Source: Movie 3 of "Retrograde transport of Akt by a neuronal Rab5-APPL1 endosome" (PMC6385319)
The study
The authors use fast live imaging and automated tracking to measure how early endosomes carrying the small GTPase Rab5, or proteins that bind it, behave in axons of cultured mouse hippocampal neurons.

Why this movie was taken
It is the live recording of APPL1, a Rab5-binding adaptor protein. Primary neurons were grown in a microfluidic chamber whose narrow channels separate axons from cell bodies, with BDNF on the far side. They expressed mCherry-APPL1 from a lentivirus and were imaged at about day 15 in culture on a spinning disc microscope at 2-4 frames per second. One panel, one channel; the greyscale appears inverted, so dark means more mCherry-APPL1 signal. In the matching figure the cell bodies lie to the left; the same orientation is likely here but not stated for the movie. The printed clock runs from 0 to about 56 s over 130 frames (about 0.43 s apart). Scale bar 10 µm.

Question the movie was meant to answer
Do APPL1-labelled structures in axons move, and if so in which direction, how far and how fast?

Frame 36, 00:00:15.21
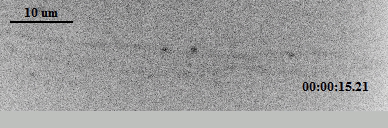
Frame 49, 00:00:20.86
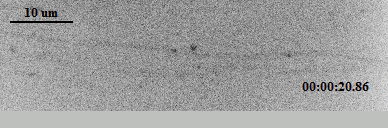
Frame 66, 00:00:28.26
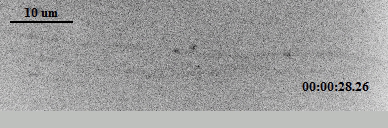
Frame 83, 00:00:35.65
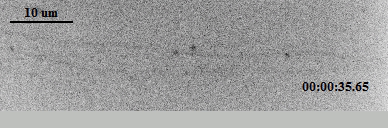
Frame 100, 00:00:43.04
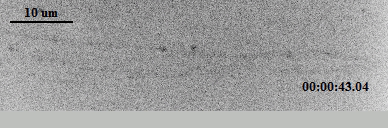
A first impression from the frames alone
The carrier stops at the same axonal point twice, about 27 s apart, and its restart hop matches the length of its earlier reversal. Seen: the carrier stops here at about 14-16 s, backs outward about 1.6 µm and parks. At about 42.2-42.6 s it hops about 1.7 µm and halts again at essentially the same point before running on. No APPL1-positive neighbour is visible there. Inference: a fixed local feature, such as a microtubule end, a crossing, an unlabelled organelle or a cortical tether, could stop the carrier. The reversal would then be a back-off, and the second attempt would succeed after under a second. The notes record the return but do not treat it as evidence for a position-coded barrier. One carrier and one return could be coincidence.

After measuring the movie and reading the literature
A moving endosome halts twice at one spot
One endosome moving along a nerve fibre stopped, crept back about 1.6 µm, waited half a minute, then jumped forward and halted again within about 0.1-0.3 µm of its first stop before moving on; this single return could be chance.

Nothing in these data tests what stops the carrier: one carrier returns once, no second carrier can be followed across the site, and nothing but APPL1 is labelled. The nearest substitute, shared stops among three carriers in movie 5, is not above chance (p = 0.19-0.48).

The movie follows one bright APPL1 carrier moving left, towards the presumed cell bodies, in short runs and stops. After passing the central endosome it halts 4.6-4.7 µm beyond it, in frames 33-38. It then creeps back and stays parked about 1.6 µm away. At frame 98 it moves again, halts in frames 99-101, and runs on. So 2 of 2 arrivals at this site ended in a halt.

The observation holds to about 0.3 µm. Sub-pixel fits put the first stop at 164.5 ± 1.5 px (163.6 in its last three frames) and the second at 162.7 ± 0.4 px, 0.13-0.29 µm apart. The larger figure exceeds the fit error, so an exact match is not shown; it is within the carrier's own wobble. The hop, 1.72 µm, is close to the reversal, 1.57 µm, but that follows from sharing a start and a stop and is not separate evidence. Drift is negligible, and no comparable labelled neighbour sits on the axon there. The second halt is only three frames, and the back-off is a decelerating creep with a time constant near 2.7 s.

For a fixed feature: the axon here is several times dimmer before the carrier arrives and after it leaves, and the carrier appears 2.5 times dimmer here, recovering later. This could mark a thinning, a height change or a crossing. It could also be optical, since the neighbouring axon dips at nearly the same position. Against: the carrier stops often, and uniform placement gives so close a return in 7-14% of cases, before allowing for choosing the event afterwards. A fixed feature and coincidence are about equally likely. An elastic tether is a third option, but published tethered endosomes recoil up to far higher speeds.

Fig. 3A appears to show this carrier, and Fig. 3B plots similar parking and reversal in another recording, without remark in the passages read. Fixed pause sites with occasional reversals are known at microtubule ends in worm axons. What is left as new is a single carrier's return to its own stop: a real, single example of a known kind of behaviour.

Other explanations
1. Coincidence: a stop-and-go carrier pauses twice at nearby points. About 40%. For: frequent pauses, 7-14% chance per return before post hoc choice, mean offset larger than fit error, no shared-stop excess in movie 5. Against: the independently dim segment.
2. Elastic tether or membrane link (to the microtubule, or to the central endosome just passed): stall at full stretch, recoil, then return to the same stretch. About 15%. For: the back-off decelerates exponentially, the hop is close to the recoil, and stall-recoil cycles occur for tethered endosomes. Against: 0.44 µm/s is within motor speeds and far below the up to 100 µm/s reported there; no visible link; no clear response of the central endosome.
3. Stage drift or a swap of spots. About 5%. Against: registration within 0.1 px and continuous tracking from frame 33 to 101. Open point: the carrier overlaps the central endosome in frames 29-31 and is dimmer afterwards, so identity before frame 32 is less sure; the two halts themselves are unaffected.
4. Loss of APPL1 at the stop, as the cause of the dimming only: less likely, because the axon dims at the same place and the carrier re-brightens on leaving.

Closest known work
Nearest: PMC7873188 (opened, passages): synaptic vesicle precursors in C. elegans axons pause at fixed microtubule ends and sometimes reverse there. Same: position-specific stops and reversals. Differs: many vesicles, sites needing at least 5 pauses and 10 traverses; other cargo and organism. What is left as new: one APPL1 carrier in a mouse axon returning to its own stop, which is only one example.
PMC4674899 (opened, passages): retrograde endosomes tethered by laser-excited nanoparticles repeatedly stall and recoil, mostly within under 2 µm. Same: repeated stall and recoil of one endosome. Differs: artificially induced, much faster recoil.
PMC6823667 (opened, passages): review; reversals may help cargo round obstacles. It cites Che et al. 2016 on cargos slowing when crossing stationary organelles, which could not be opened.
PMC9008462 (opened, passages): BDNF endosomes in sensory axons with pauses and rare reversals; cites local axonal structures as a cause of pauses in NGF endosomes.

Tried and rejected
Drift: registered within 0.1 px. A hidden APPL1 neighbour on the axon: none in averages with the carrier away. A second carrier as a test of the site: a faint leftward track at x=340-197 in frames 96-116 is lost at the central endosome, so 0 other carriers test the site. APPL1 shedding as cause of the dimming: disfavoured. Simple defocus: spot widths do not grow, so the cause of dimming stays open. Shared-stop excess in movie 5: not significant at any of three tolerances (p = 0.48, 0.19, 0.31).

